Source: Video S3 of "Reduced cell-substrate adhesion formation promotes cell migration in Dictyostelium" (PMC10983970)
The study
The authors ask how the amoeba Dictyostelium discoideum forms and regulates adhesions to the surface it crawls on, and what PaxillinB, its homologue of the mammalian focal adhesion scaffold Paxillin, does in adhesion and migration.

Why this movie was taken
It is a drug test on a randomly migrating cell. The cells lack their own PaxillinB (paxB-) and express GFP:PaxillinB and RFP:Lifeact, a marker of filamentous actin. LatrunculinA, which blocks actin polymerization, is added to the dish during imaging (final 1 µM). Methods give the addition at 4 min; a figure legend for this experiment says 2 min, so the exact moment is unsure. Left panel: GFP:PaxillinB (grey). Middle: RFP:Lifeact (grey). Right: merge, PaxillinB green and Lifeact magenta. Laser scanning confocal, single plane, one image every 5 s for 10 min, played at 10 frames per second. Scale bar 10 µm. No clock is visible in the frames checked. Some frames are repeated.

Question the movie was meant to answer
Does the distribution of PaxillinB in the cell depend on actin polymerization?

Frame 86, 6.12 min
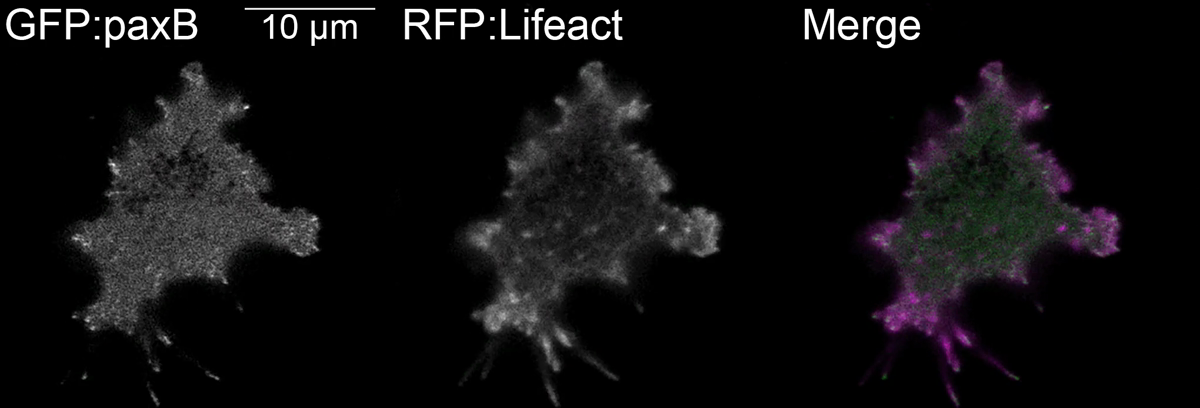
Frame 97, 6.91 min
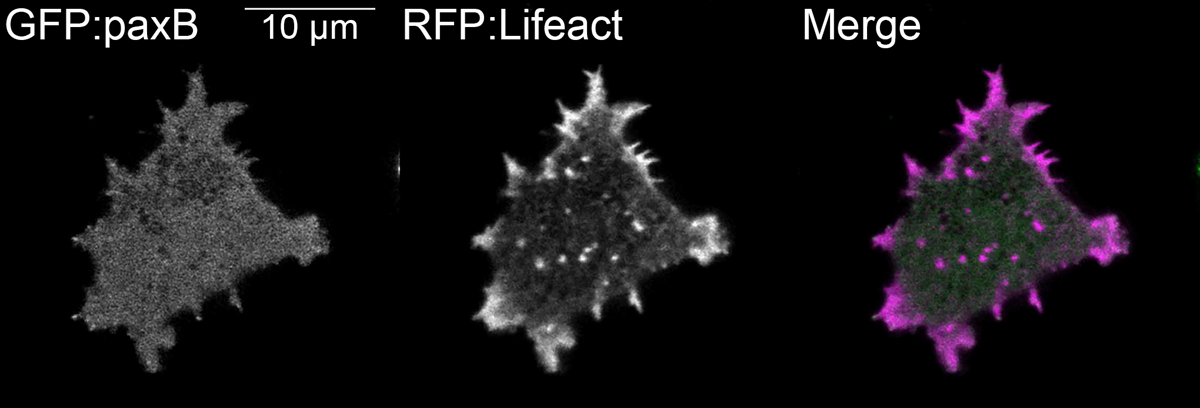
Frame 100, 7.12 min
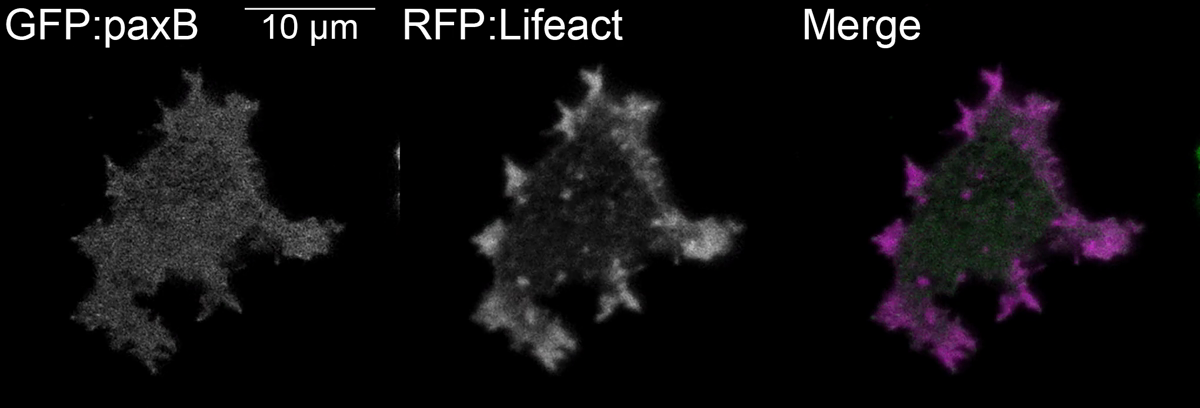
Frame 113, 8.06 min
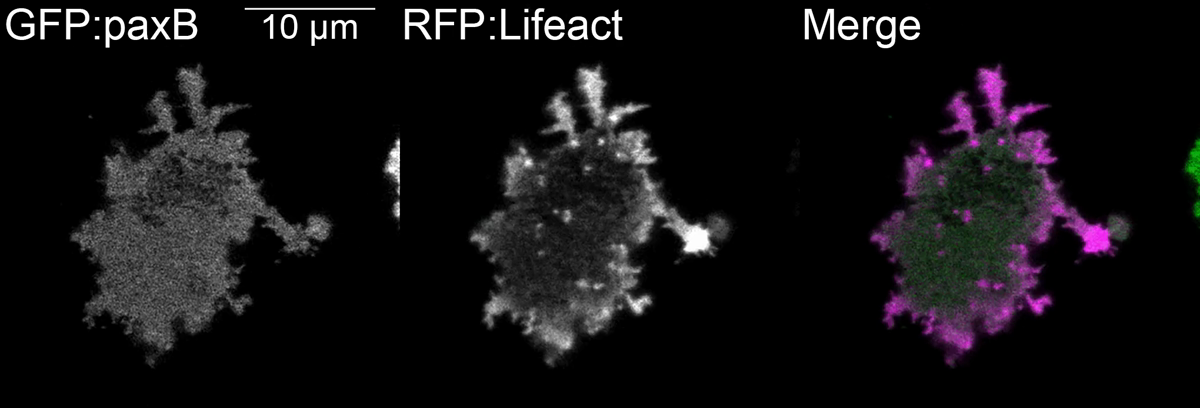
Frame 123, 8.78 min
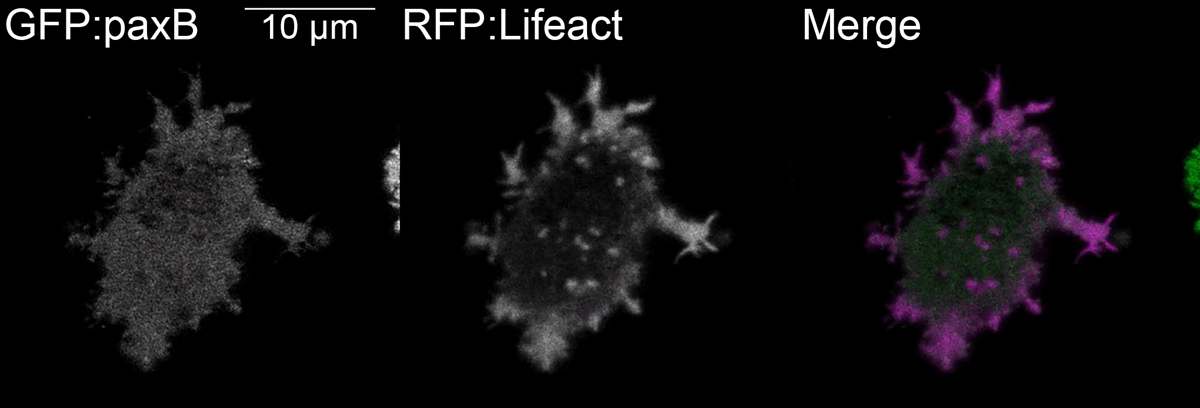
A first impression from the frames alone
Under LatrunculinA, F-actin separates into a depleted ventral centre and an enriched rim, rather than falling everywhere. The frames show Lifeact weakening over the central footprint while marginal lobes, spikes and the arm end stay bright or brighten. From about 7.4 min the border between the dim centre and bright rim is fairly sharp. GFP:PaxillinB stays almost even across this border, so thickness or focus alone is a poor explanation. Filaments lost uniformly should release Lifeact into a diffuse pool, yet the centre gets darker, which suggests redistribution. In other work, Dictyostelium recovering from actin depolymerization forms actin patches and waves, so a self-organized two-state cortex is a possible inference. Scarce monomers captured by rim nucleators, or a ventral meshwork with faster turnover, are alternatives. The notes report central loss but do not explain the border or the rim gain.

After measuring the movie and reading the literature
Latrunculin strips central actin, sparing rim and spots
In the one amoeba filmed, a low dose of a drug that blocks actin assembly halved the actin-marker signal across the centre within about 15 seconds, while the rim dipped and then recovered and small central spots brightened, so the marker did not fall evenly.

What cannot be tested comes first: there is one treated cell, one plane, no vehicle control, no z-stack and no phalloidin. The claim covers this cell and this marker only.

A crawling Dictyostelium cell carries a fine actin meshwork on its underside, plus brighter lobes, spikes and spots. The reader proposed that LatrunculinA does not remove these equally. The pixels agree: corrected for PaxillinB, rim-to-centre Lifeact contrast rose from 1.32±0.08 to 2.90±0.13, above the pre-drug maximum in 35 of 35 images after frame 105 and 0 of 64 before. Frames 65-83 are a freeze, so the response is fast: central signal fell from 0.82 to 0.42 in 15 s, in all four quadrants together. Ratio maps were two-peaked in 33 of 35 late images and 4 of 63 before. The border is about 1.2 um wide, wider than blur, with PaxillinB nearly flat across it.

Two parts of the claim shrink. The rim is not spared at first: it drops from 1.19 to 0.83, then recovers, ending about 40% above the minutes before the drug but only about 11% above the movie's start; 7 of 35 late images exceed the early maximum. Nor is the pattern drug-specific: the untreated S1 cell has a double ratio of 2.37±0.46 and two peaks in 28 of 121 images.

S1 raises the worry that added liquid shifted the focus. Against that, central spots brightened from 0.41 to 1.00 relative to PaxillinB while the meshwork halved; before the drug (r=0.57) and in S1 (r=0.68) the two rise and fall together. Spots had, however, declined from 0.71 before the drug, and their raw contrast never regains its starting level. Focus may contribute.

The best explanation, about 60%, is incomplete depolymerization: the ventral meshwork goes first, and surviving structures keep or regain probe. Whether actin or only Lifeact moves is untested. A wave-type cortex is less likely, since no front was seen and the bright territory persists.

The paper's text discusses only PaxillinB foci, while Fig 2C shows the actin pattern without remark. The nearest known result is the toroid with a disassembled centre during recovery from LatA (PMC3199247); turnover-dependent loss is established (PMC2851664). What remains new is the acute time course at 1 uM, in one cell.

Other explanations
1. Focal plane rose from the ventral cortex when 1 ml was added (about 15-20% as main cause). FOR: S1, perhaps imaged higher, has a dim centre and bright rim in 49 of 121 images above 2.37; the fall is simultaneous everywhere and rebounds briefly in frames 88-89, as a focus jolt could do. AGAINST: after the drug, puncta rose 0.41 to 1.00 while meshwork fell 0.72 to 0.40; the two co-varied before the drug (r=0.57) and in untreated S1 (r=0.68), so defocus should dim both. Puncta stay sharp (0.49 to 0.56 um), footprint unchanged, depletion lasts to the end. A contribution is not excluded.
2. Self-organized two-state cortex, as in recovery waves and toroids (about 10%). FOR: two-peaked map, depleted centre, persistent border; similar toroid in PMC3199247. AGAINST: no wave front; all quadrants fall together, territory persistent. PIP3 and PTEN not imaged.
3. Lifeact redistribution without rim F-actin gain (about 10% as sole cause of the rim rise; likely contributes). FOR: slice total nearly unchanged, rim barely above its early level. Not separable here.
4. Thickness, bleaching, saturation, display: not supported as sole cause; PaxillinB nearly flat across the border, the change is abrupt, few cell pixels saturate. Slow pre-drug loss of Lifeact does inflate the rim gain.

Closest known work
Nearest, PMC3199247 (opened): Dictyostelium after 5 uM LatA washout shows a toroid stage, actin along the perimeter of the attached surface and centre largely disassembled; clathrin-associated clusters; rudimentary waves in some cells at 2 uM. Differs: recovery and waves, TIRF, LimE marker. Left as new: acute onset at 1 uM without washout or a visible wave, and its time course, in one cell.
PMC2851664 (opened): depolymerization rate set by turnover; two actin states separated by waves.
PMC8352590 (opened): 1 uM LatA leaves DdMyo7 cortex:cytoplasm at 1.12 against 1.02 at 5 uM, fitting partial action; a myosin, not actin.
PMC4598863 (opened): ForA rear cortex, a candidate resistant pool; no latrunculin passage found.
PMC4938087, PMC11658709 (opened): no such map in the passages read.

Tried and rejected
Repeated frames excluded. Brightness changes: uncorrelated. Thickness: PaxillinB nearly flat. Pure defocus: puncta and meshwork diverge after the drug but co-vary before it and in S1. Lasting rim gain over the movie's start: weak, 7 of 35 images. "Absent without drug": rejected, S1 shows a milder form; its bimodality coefficient of 0.54 is close to 0.58 for late LatA (0.45 before). Travelling wave: no front seen. One run returned no output, rerun as a check. Ten searches found no acute LatA rim/centre map in Dictyostelium; older Gerisch papers did not come up in the searches.

